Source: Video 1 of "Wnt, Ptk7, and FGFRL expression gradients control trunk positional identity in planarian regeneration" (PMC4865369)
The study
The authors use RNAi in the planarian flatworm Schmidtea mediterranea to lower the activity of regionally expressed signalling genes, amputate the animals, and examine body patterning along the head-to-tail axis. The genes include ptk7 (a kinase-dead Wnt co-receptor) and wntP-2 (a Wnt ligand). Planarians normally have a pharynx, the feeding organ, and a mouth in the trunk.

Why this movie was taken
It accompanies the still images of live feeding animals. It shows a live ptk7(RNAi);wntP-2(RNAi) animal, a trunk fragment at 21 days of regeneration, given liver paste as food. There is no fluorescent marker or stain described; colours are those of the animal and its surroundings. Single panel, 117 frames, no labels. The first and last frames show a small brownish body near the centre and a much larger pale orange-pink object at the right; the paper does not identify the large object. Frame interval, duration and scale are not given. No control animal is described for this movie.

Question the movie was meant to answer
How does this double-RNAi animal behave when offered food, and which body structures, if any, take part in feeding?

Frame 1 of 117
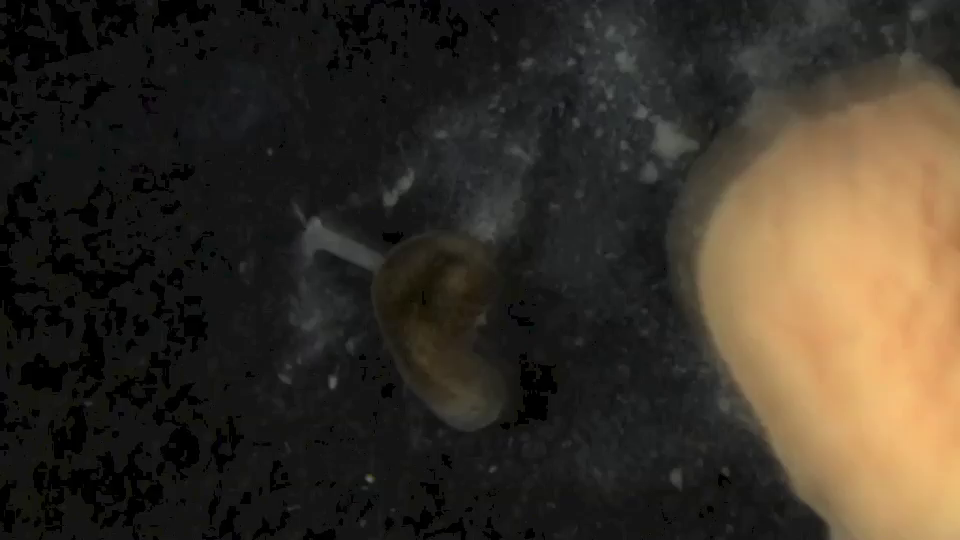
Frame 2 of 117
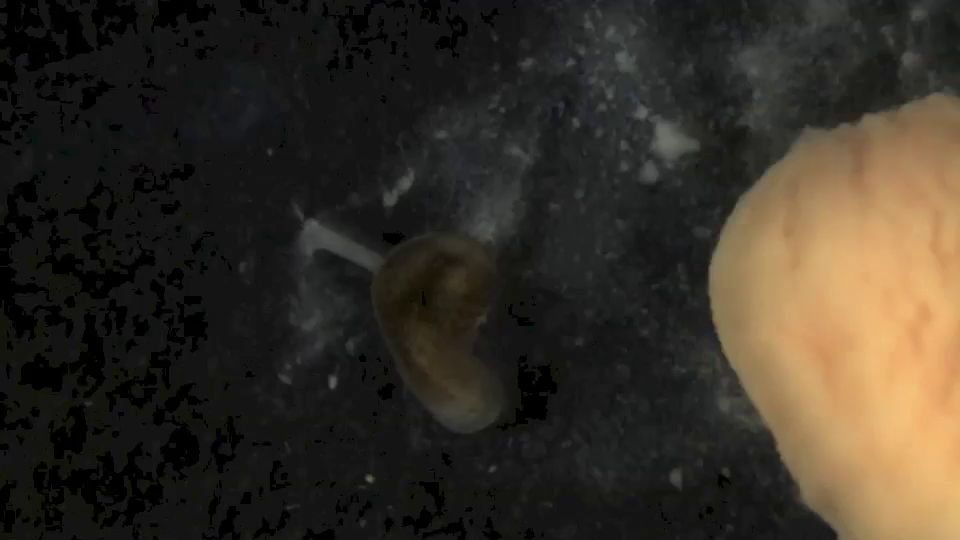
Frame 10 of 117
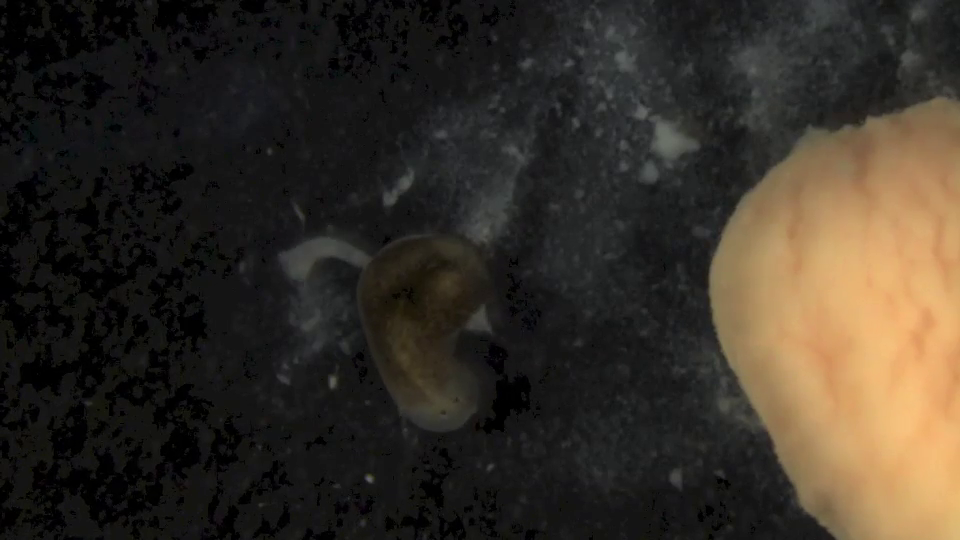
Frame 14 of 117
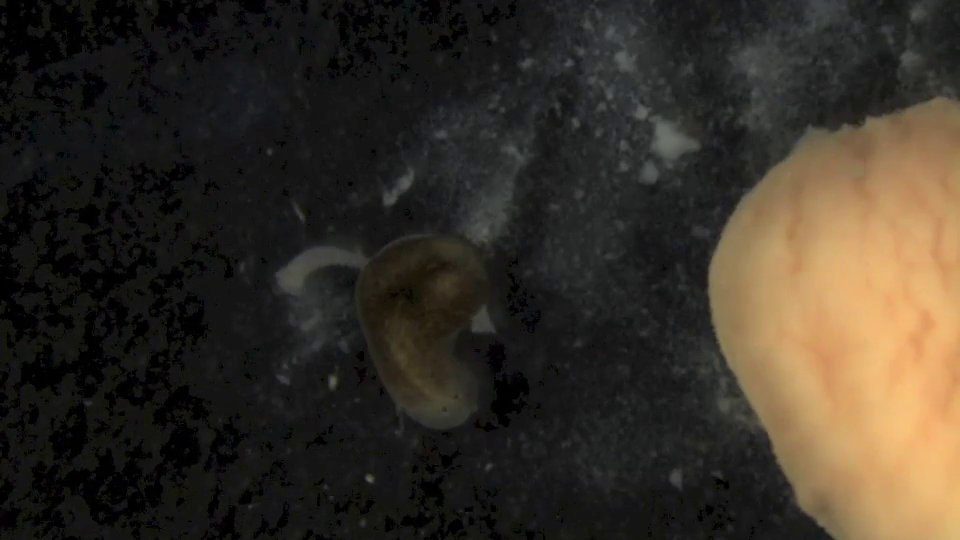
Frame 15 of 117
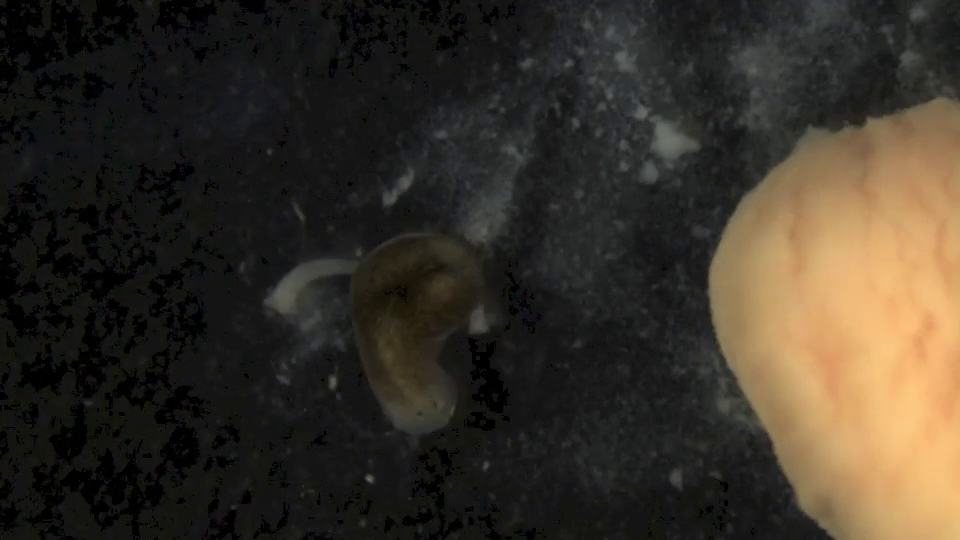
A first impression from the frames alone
One regenerated trunk fragment appears to deploy two mobile pharynges. The frames show two pale, flared, unpigmented tubes on opposite sides of one pigmented body. Each changes shape without matching trunk movement, as in frames 10-27 and 63-116. Normal planarians have one trunk pharynx. Other work reports extra posterior pharynges after wntP-2 RNAi, so this fits a duplicated or expanded trunk region. That both tubes are pharynges is inferred from shape, flared lip and movement. The mouths are ventral and hidden, and no control is shown.

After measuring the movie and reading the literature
Flatworm uses two feeding tubes at once
One regenerating flatworm with two signalling genes turned down pushes out two separate feeding tubes and moves each on its own near food, which the source paper itself reports.

Not testable here: the underside, the number of mouths, staining of this animal, and a filmed control. Everything below concerns one animal.

A normal planarian feeds by pushing one muscular tube, the pharynx, through a mouth on its underside. This regenerated trunk fragment, with ptk7 and wntP-2 lowered, pushes out two. Both flared tubes are clear, on different margins, in 98 of 117 frames; in the rest one or both are withdrawn or barely out. The animal has a single eye-bearing end.

The tubes behave as organs, not debris. The left one shortens from about 80 pixels to nothing by frame 53, extends again beyond 100, and is almost gone in the last frame. While it sweeps about 70 pixels, the body centre moves much less. The right one emerges, withdraws by frame 46 and returns at about frame 60, free of food until frame 72. Abrupt transitions make speeds unsafe, but both tubes are present within continuous runs.

Both seem to reach food at different times. A pale cloud beside the left tube fades from 43.4 to 31.6 between frames 1 and 50 while nearby background stays level; dispersal or coverage is not excluded. From frame 72 the streak at the right tube flows towards the animal by about 15 pixels per run, while static debris stays still. Swallowing itself is not seen. Tail paling, which I first took for gut filling, starts from a dip and ends only slightly above the earlier level, so it is weak evidence.

That the left tube is the original and the right one ectopic is inferred from position. The right exit moves towards the tail across a withdrawn gap, so a third pharynx is possible.

None of this is new. The source took the movie to show it: its caption names both the original and ectopic pharynges feeding, and Figure 2D is a marked still of this scene. Staining found ectopic pharynges in 45 of 55 animals for this gene pair and none of 46 controls. The companion paper PMC4865367 reports both pharynges projected at once, each searching independently, sometimes on opposite sides. PMC4661829 earlier showed a second posterior pharynx and mouth after lowering wnt11-5.

At most, one detail is left: one tube keeps searching while the other has food. That is a small extension of known behaviour in one animal. The finding is real, correctly interpreted and already reported.

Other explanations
1. The right tube is mucus or a food strand. For: it touches a food streak after frame 71. Against: it is free of food and flared at frames 4-44 and 60-71 and withdraws between. About 2%.
2. One pharynx seen on both sides of the body. For: mouths hidden. Against: two free flared tips at once in 98 frames, with separate movement. About 1%.
3. Torn tissue or gut. Against: repeated extension, bending and full withdrawal. Under 1%.
4. A sub-case of the best explanation, not a competitor to it: three pharynges, the right tube of frames 4-44 differing from that of 60-117. For: the exit moves from the concave margin to the tail corner across a withdrawn gap. Against: body reshaping could do this. About 8%, not excluded; two ectopic pharynges are also reported in the source.

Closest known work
PMC4865369 (source; passages opened): same animal, same conclusion.
PMC4865367 (passages opened): nearest other paper. In ndl-3;wntP-2 or wntP-2 RNAi, animals 'simultaneously projected both pharynges and each pharynx displayed independent food searching behavior, such as on opposite sides of the animal'; its video includes a control. Same behaviour; differs in the genes lowered (no ptk7). Nothing of substance is left as new.
PMC4661829 (passages opened): wnt11-5 (wntP-2) RNAi gives a second posterior pharynx, always with a second mouth, in fixed animals. Same duplication; the passages read showed no feeding.

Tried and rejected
Early body masks missed or overgrew parts of the animal and were dropped. Background-subtracted tube masks lost the left tube after frame 67; a fixed threshold recovered it, but failed at frames 13-17. The first kymograph line left the streak and was redrawn. Tail brightening from 30 to 47 looked like gut filling, but run averages show it starts from a dip, so it is not used as proof. Body area growth may be stretching or mask growth. My earlier view that only the right tube visibly took food was wrong: a cleaner box shows the left food cloud also fading, in line with the caption. That loss could include dispersal or coverage by the body.

